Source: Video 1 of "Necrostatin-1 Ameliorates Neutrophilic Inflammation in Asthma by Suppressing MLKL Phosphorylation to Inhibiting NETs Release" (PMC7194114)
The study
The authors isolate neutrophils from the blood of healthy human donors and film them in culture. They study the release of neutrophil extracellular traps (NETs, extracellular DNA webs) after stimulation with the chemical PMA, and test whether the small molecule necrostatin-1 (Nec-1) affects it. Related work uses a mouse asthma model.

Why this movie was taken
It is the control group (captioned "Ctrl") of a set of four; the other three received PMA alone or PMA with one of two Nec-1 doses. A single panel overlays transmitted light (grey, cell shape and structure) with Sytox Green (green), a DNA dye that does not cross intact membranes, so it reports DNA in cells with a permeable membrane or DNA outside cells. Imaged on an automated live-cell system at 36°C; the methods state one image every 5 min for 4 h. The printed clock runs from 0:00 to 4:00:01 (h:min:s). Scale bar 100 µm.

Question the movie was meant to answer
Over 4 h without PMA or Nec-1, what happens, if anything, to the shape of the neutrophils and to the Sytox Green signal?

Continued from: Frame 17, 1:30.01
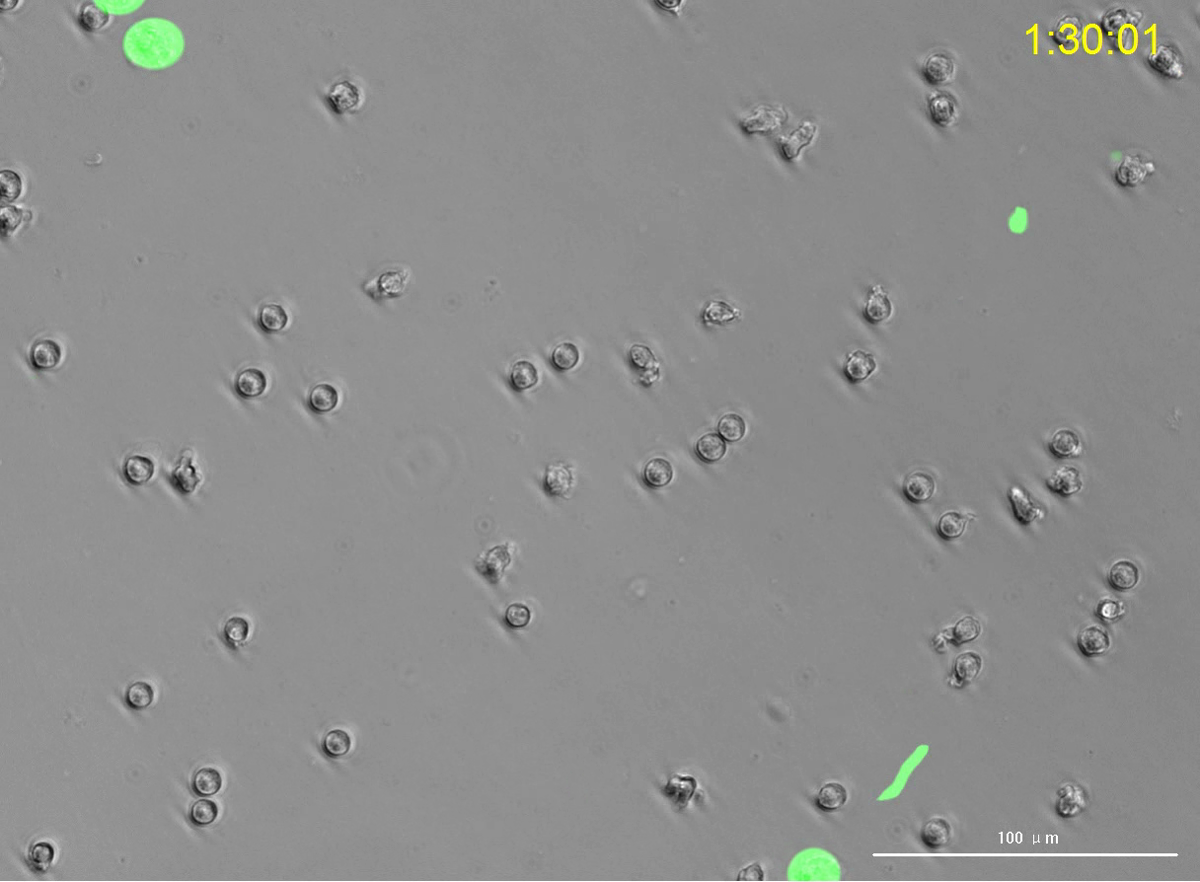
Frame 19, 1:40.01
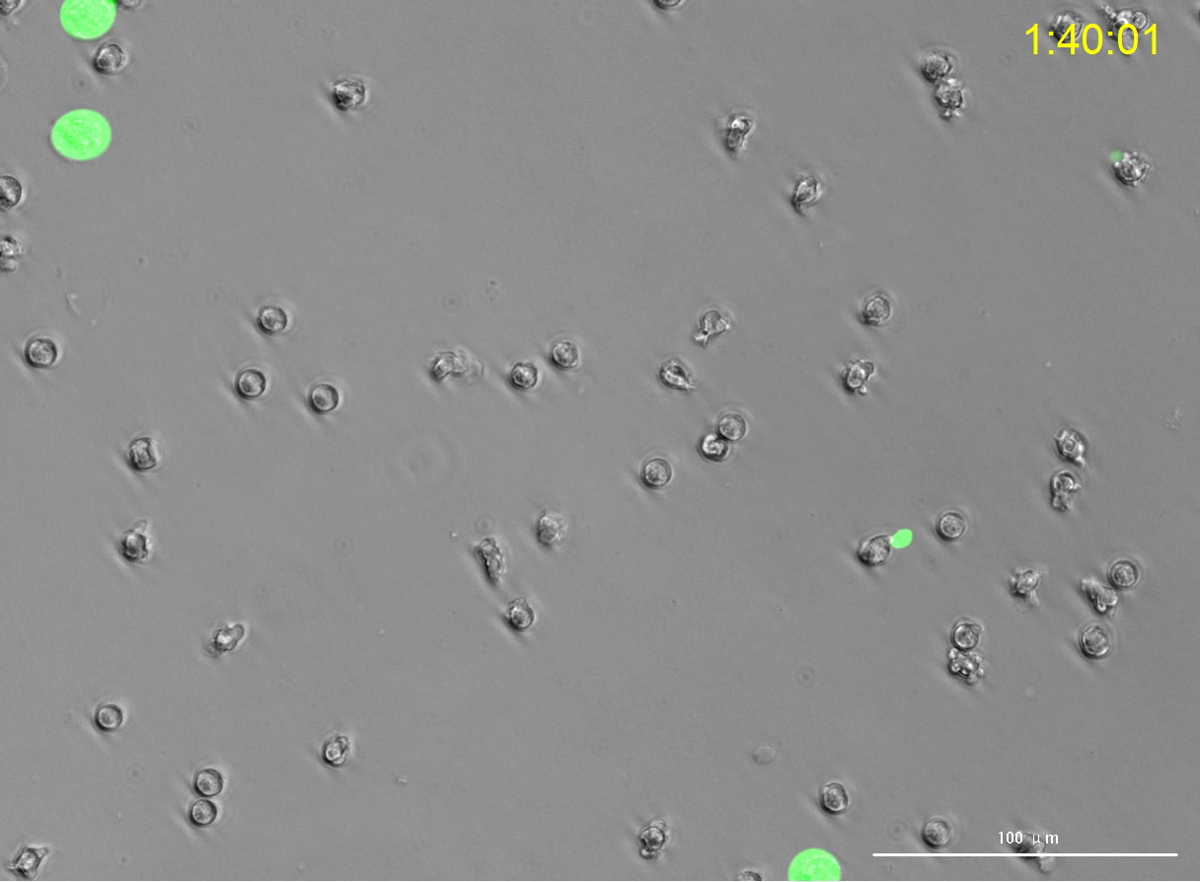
Activation has now reached more than half of the unstimulated neutrophils without costing any visible cell its membrane: only about twenty of roughly fifty are still smooth spheres, down from nearly thirty at 1:30. At least five previously smooth spheres have roughened, flattened or become angular, mostly in place, including the lower member of the central pair while its partner stays round. It still reverses: the neutrophil that shed its overlying DNA has retracted its thin process within 5 min and is smooth and dye-excluding. Knobbly outlines are probably actin ruffles, though blebbing cannot be excluded in the roughest cells.

Crawling cells also change direction. The small cell between two right-hand neighbours moved outward, then back, roughly 15–20 µm each way; a ruffled cell probably crossed the drift by about 40 µm in 5 min. Two elongated partners separated from about 13 to 30 µm.

The Sytox-positive blob drifted against a neutrophil that itself slid about 25 µm downstream and still excludes dye, so contact is not release. The discs drift more slowly, perhaps rolling on the dish, and the elongated body has left.

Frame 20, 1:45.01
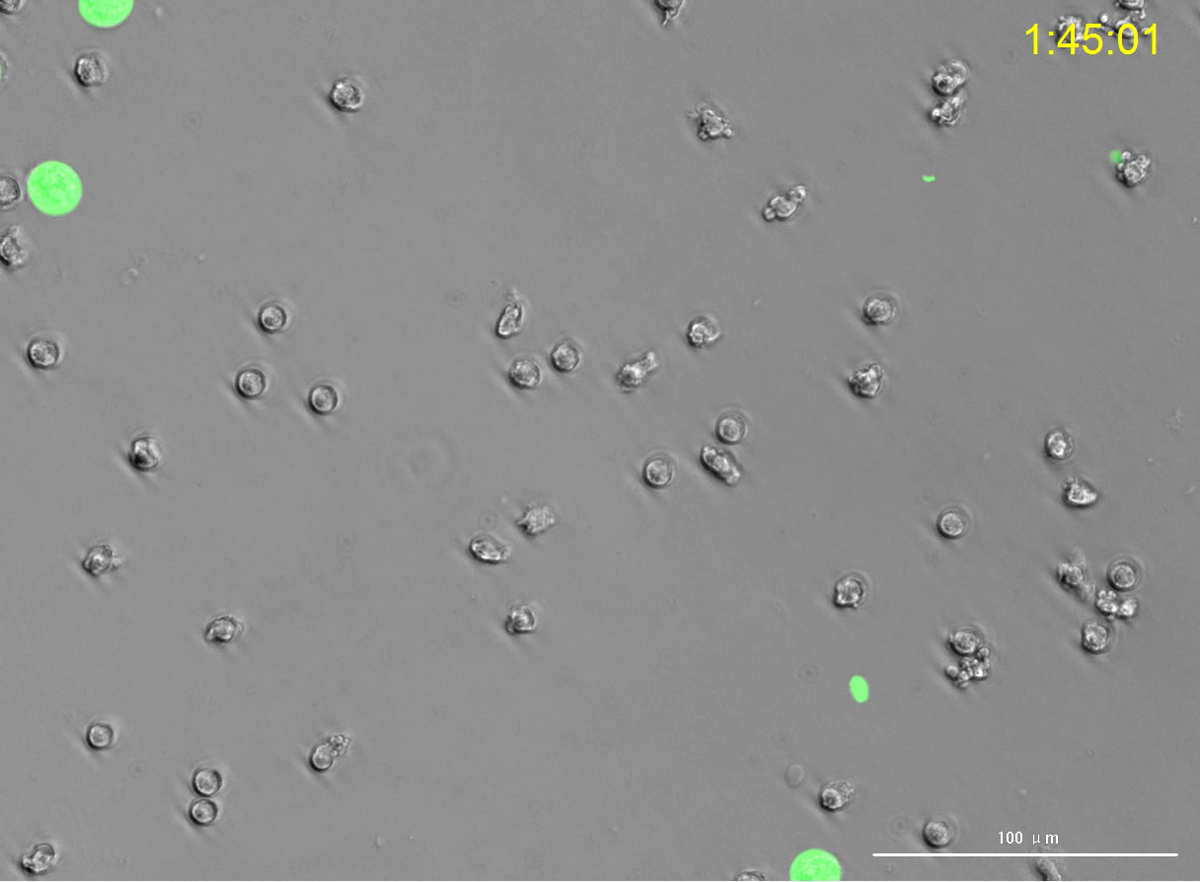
The unstimulated neutrophils stay split between quiet and active cells, and no fully visible intact cell has taken up Sytox Green. Three neighbouring smooth spheres and a round pair have hardly moved, so ageing on the dish does not activate every cell at once. Around them, the lower member of the central pair has elongated away from its round partner, and a ruffled cell has probably crawled about 27 µm upstream. Activation still reverses: one armed cell has nearly rounded up.

Several cells now carry rounded knobs, most clearly the lower member of a right-hand pair. These look more like blebs, where membrane lifts off the actin cortex, than thin ruffles. They could reflect strong contractility or early apoptosis, and dye exclusion alone cannot separate the two.

The neutrophil touched by the Sytox-positive blob still excludes dye after the blob drifted on about 51 µm, so it is an unlikely source. One refinement: the lowest disc stayed put while another moved about 20 µm, so attachment differs among dead remnants too.

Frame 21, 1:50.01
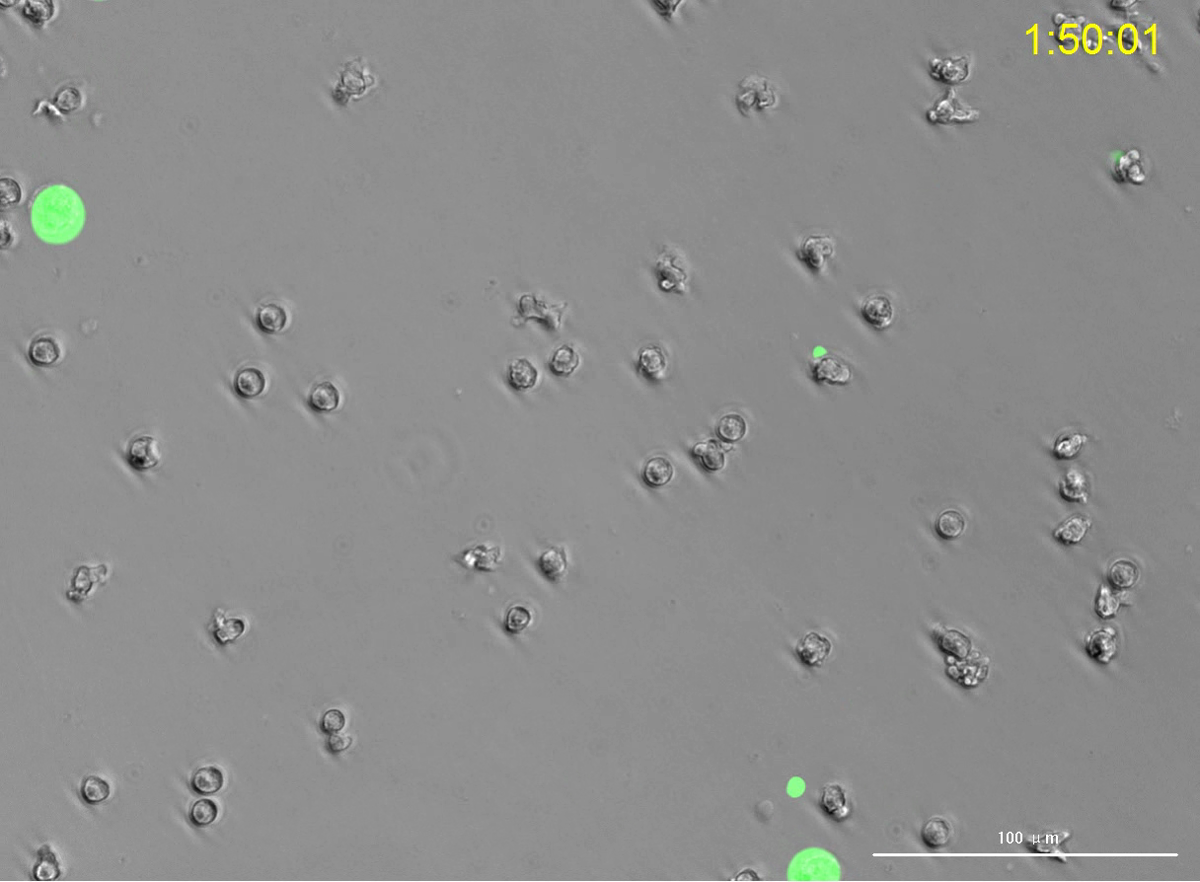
The unstimulated neutrophils keep remodelling, and no fully visible intact cell has taken up Sytox Green. An isolated neutrophil near the upper left, round with a slightly rough edge since 1:20, has become heavily ruffled and spread within 5 min, showing that activation does not require a touching neighbour. It still reverses: the lower member of the central pair has shortened into a compact, knobbly cell, while the three neighbouring spheres remain quiet.

In the lower-right pair, the heavily knobbed neutrophil has exchanged its separate knobs for a broader, rough mass. This suggests active cortical blebbing or ruffling rather than fixed fragments, though early apoptosis remains possible.

One ruffled neutrophil in the upper field probably crawled about 18 µm upstream. Another roughened cell moved about 23 µm along the drift, so surface activation need not mean firm attachment.

A Sytox-positive speck, probably carried about 67 µm downstream, now touches a dye-excluding neutrophil, making local DNA release unlikely. The lowest disc stays fixed.

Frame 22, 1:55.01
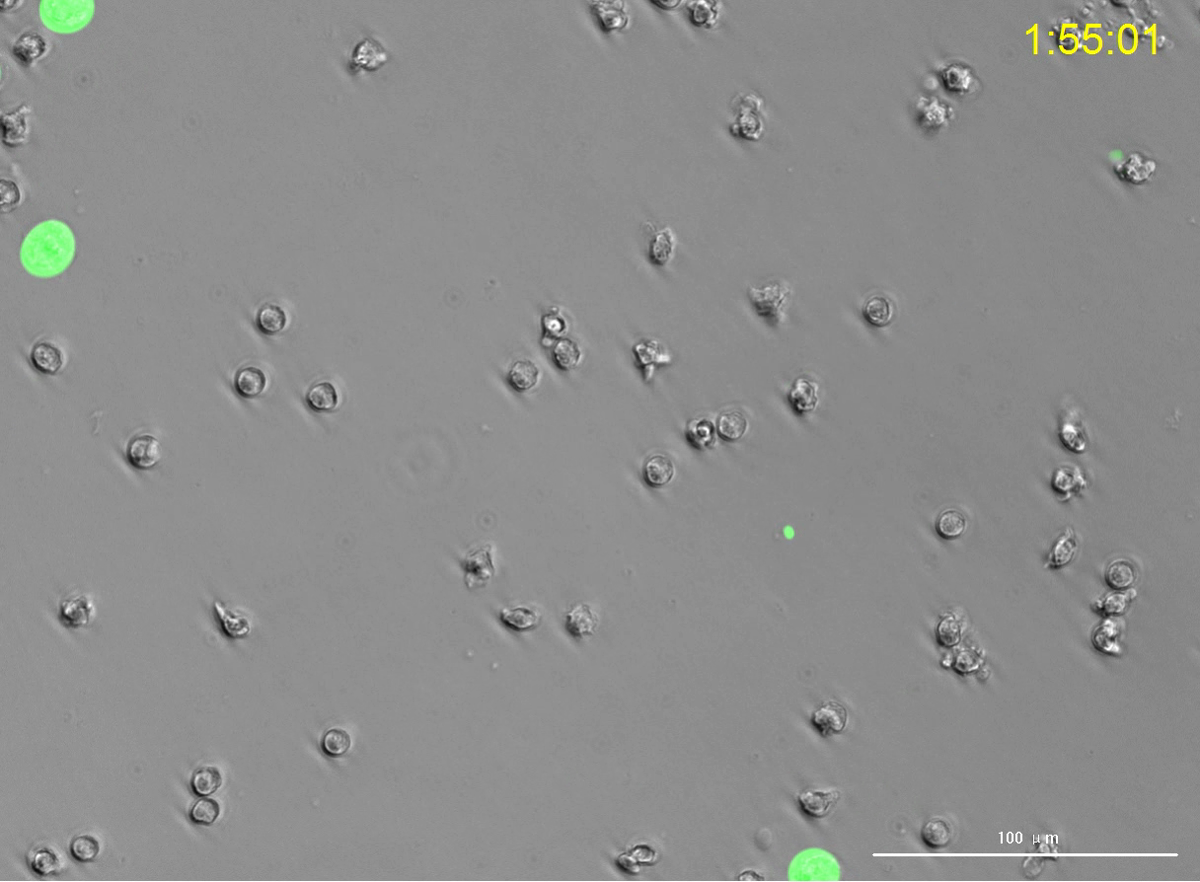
The unstimulated neutrophils keep cycling between resting and polarised shapes nearly two hours in, and none that is fully visible has taken up Sytox Green. Within 5 min, a round cell in the central cluster has pushed out several arms and another nearby has elongated, while a spread, ruffled one has contracted into a compact cell touching its neighbour. The three quiet spheres are still unchanged.

The isolated upper-left cell that had just ruffled has moved about 10 µm upstream, so its activation probably included adhesion and crawling. A smooth sphere lower down slid about 19 µm downstream.

The knobbed lower-right cell has separate knobs again. Such turnover fits repeated blebbing by a living cortex, although early apoptotic cells bleb too.

The Sytox-positive speck has drifted about 60 µm away, and the cell it touched probably remains as a roughened, dye-excluding one nearby. A labelled disc at the upper edge has come back into view; it is probably the one that has lain there from the start, so it adds no new dead material.

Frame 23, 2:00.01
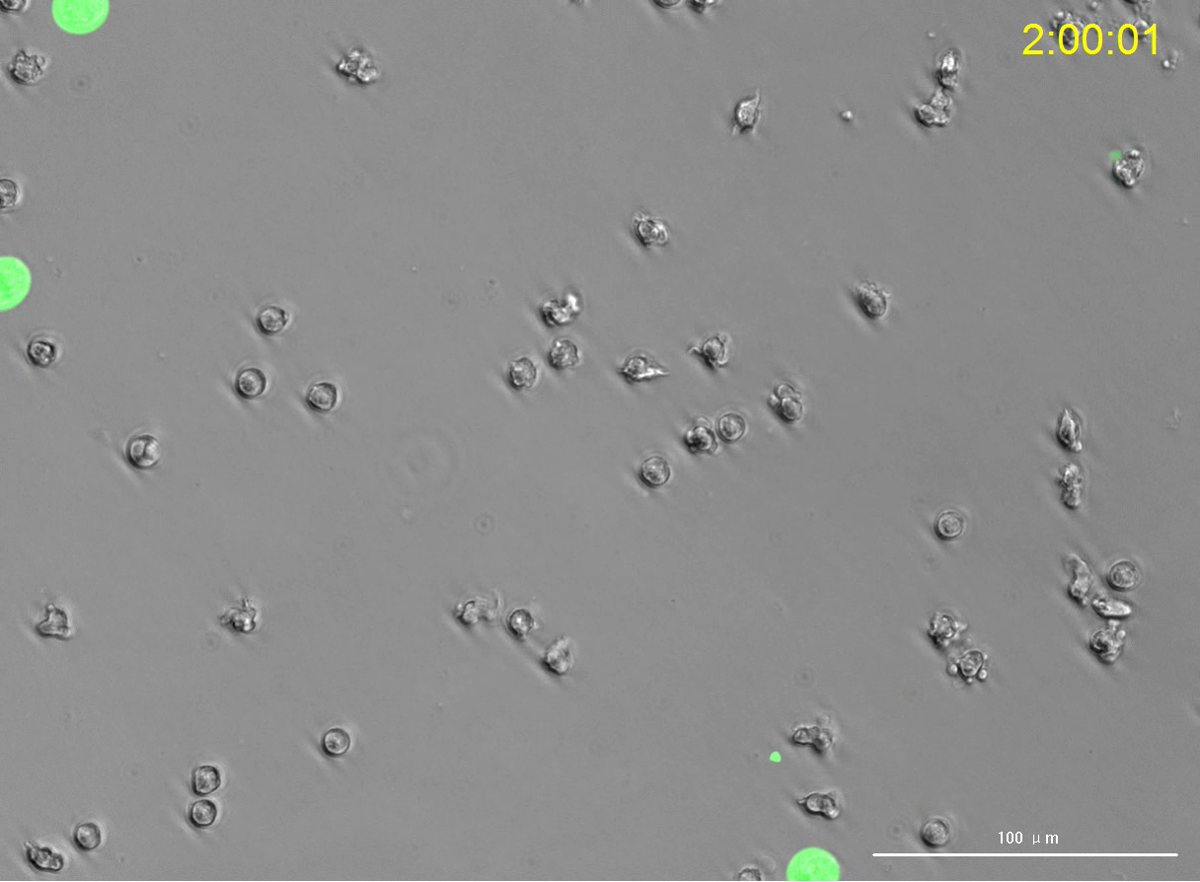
The unstimulated neutrophils are still motile and dye-excluding at two hours, but in more of them the actin cortex is active. A smooth sphere right of the central cluster has probably become ruffled and elongated almost in place. The upper member of the cluster's close pair has extended an arm and left its partner. Polarity still resets within 5 min: the lower-left tailed cell has replaced its tail with several short projections, and an elongated cell below the cluster has rounded up as a ruffled neighbour moved about 16 µm toward it.

The three quiet spheres remain unchanged. Another stationary sphere shows a sharper division inside, perhaps nuclear lobes or a vacuole; Sytox Green exclusion argues against lysis.

The knobbed lower-right neutrophil now has a rounder body with discrete knobs, continuing its bleb-like remodelling, so early apoptosis stays open. The Sytox-positive speck drifted about 74 µm downstream while the lowest disc stayed fixed, so the signal still comes from pre-labelled remnants.

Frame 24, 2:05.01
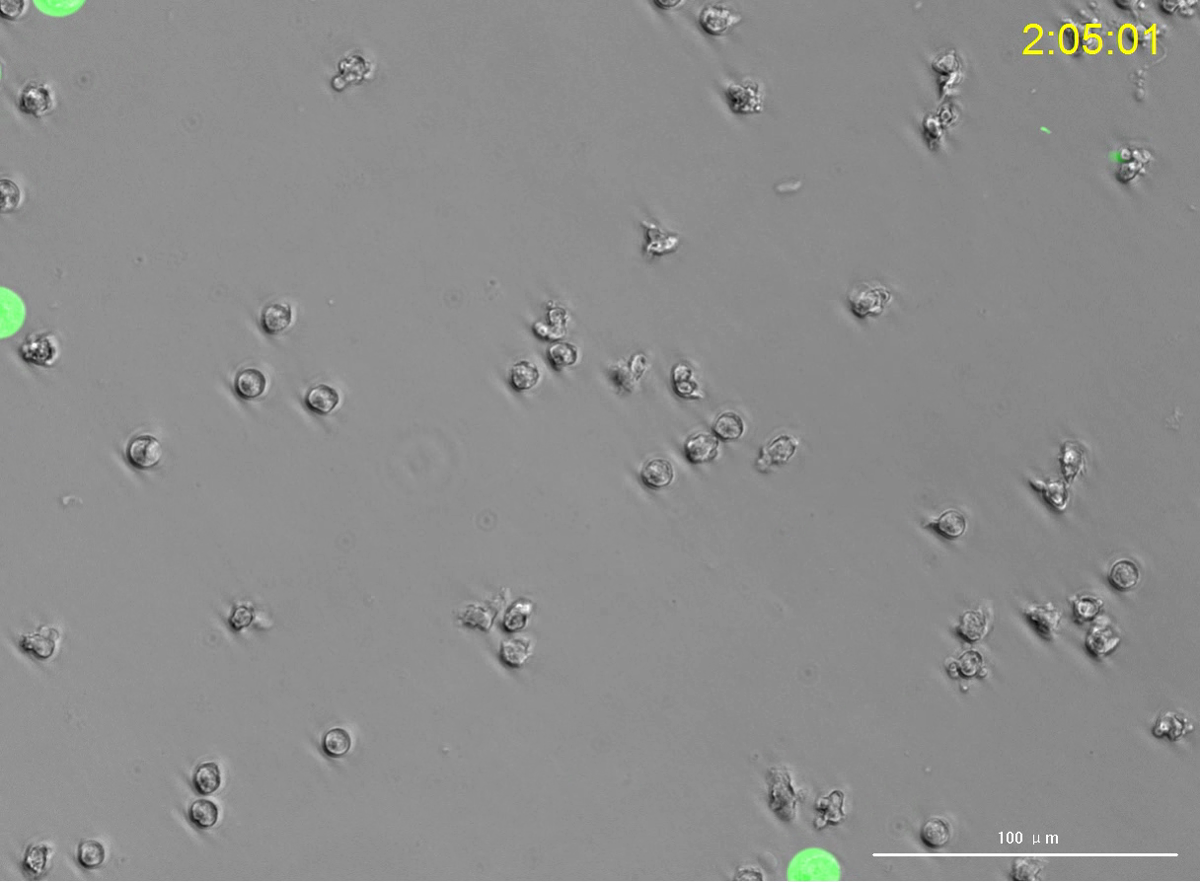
The unstimulated neutrophils keep their membranes intact while activation reaches some of the quiet cells. The sphere near the left-hand Sytox-positive disc has ruffled, and an isolated sphere on the right has sent out a pointed process, both almost in place. Two of the three long-quiet spheres are slightly angular, perhaps beginning to spread. In the internally divided sphere, the partition has shifted and shortened, which suggests mobile nuclear lobes or a changing vacuole; it still excludes Sytox Green.

Crawling remakes contacts: one member of the lower-central trio moved about 14 µm to join its partners, and two right-hand cells now touch.

The knobbed lower-right neutrophil now has a small particle beneath it, perhaps a shed bleb, which modestly strengthens the case for early apoptosis.

The drifting Sytox-positive speck has left, and a thin sliver has appeared away from any cell. Two discs moved about 10 µm in different directions, so shared drift alone cannot explain their movement.

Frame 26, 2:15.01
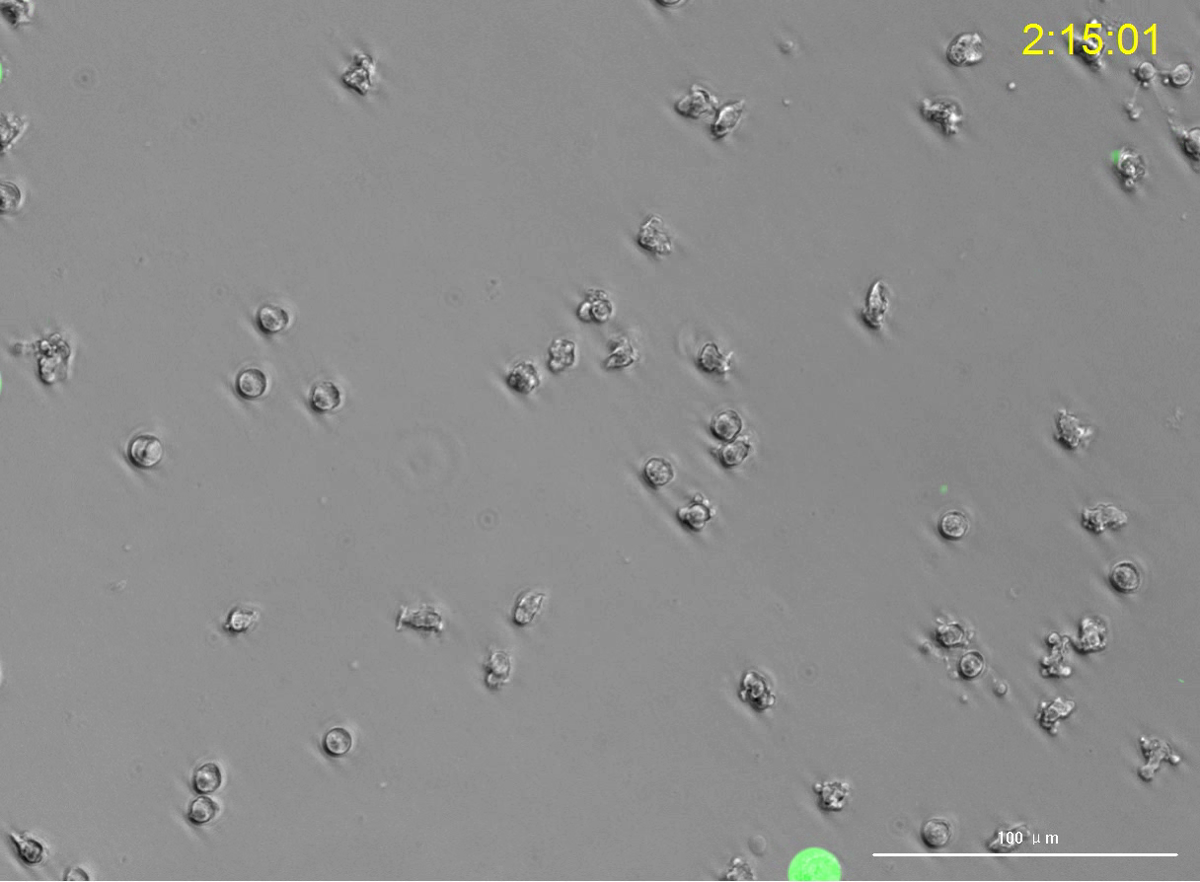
The unstimulated neutrophils still exclude Sytox Green, but some active cells now seem to shed membrane. The knobbed lower-right neutrophil has become a smoother, compact sphere with several small particles nearby. Detached blebs would fit this and strengthen the case for early apoptosis, although recovery after vesicle shedding is possible. Near the upper-right edge, small round bodies are joined by thin strands. They may be blebs on membrane tethers; in other work, living neutrophils also extend beaded tubulovesicular filaments many cell diameters long (PMC7014225). They carry no Sytox signal, so they do not look like NET DNA.

Motility persists: a flattened cell near the bottom contracted while moving about 35 µm upstream in 10 min, and the lower-central trio dispersed. The isolated right-hand sphere retracted its pointed process within 5 min. Two of the three long-quiet spheres stay slightly angular without spreading, so any activation there is slow. The internally divided sphere keeps rearranging its contents without taking up dye.

A Sytox-positive particle, probably the earlier sliver, has drifted downstream, and the left-hand discs have largely left, so signal in view has fallen through export.

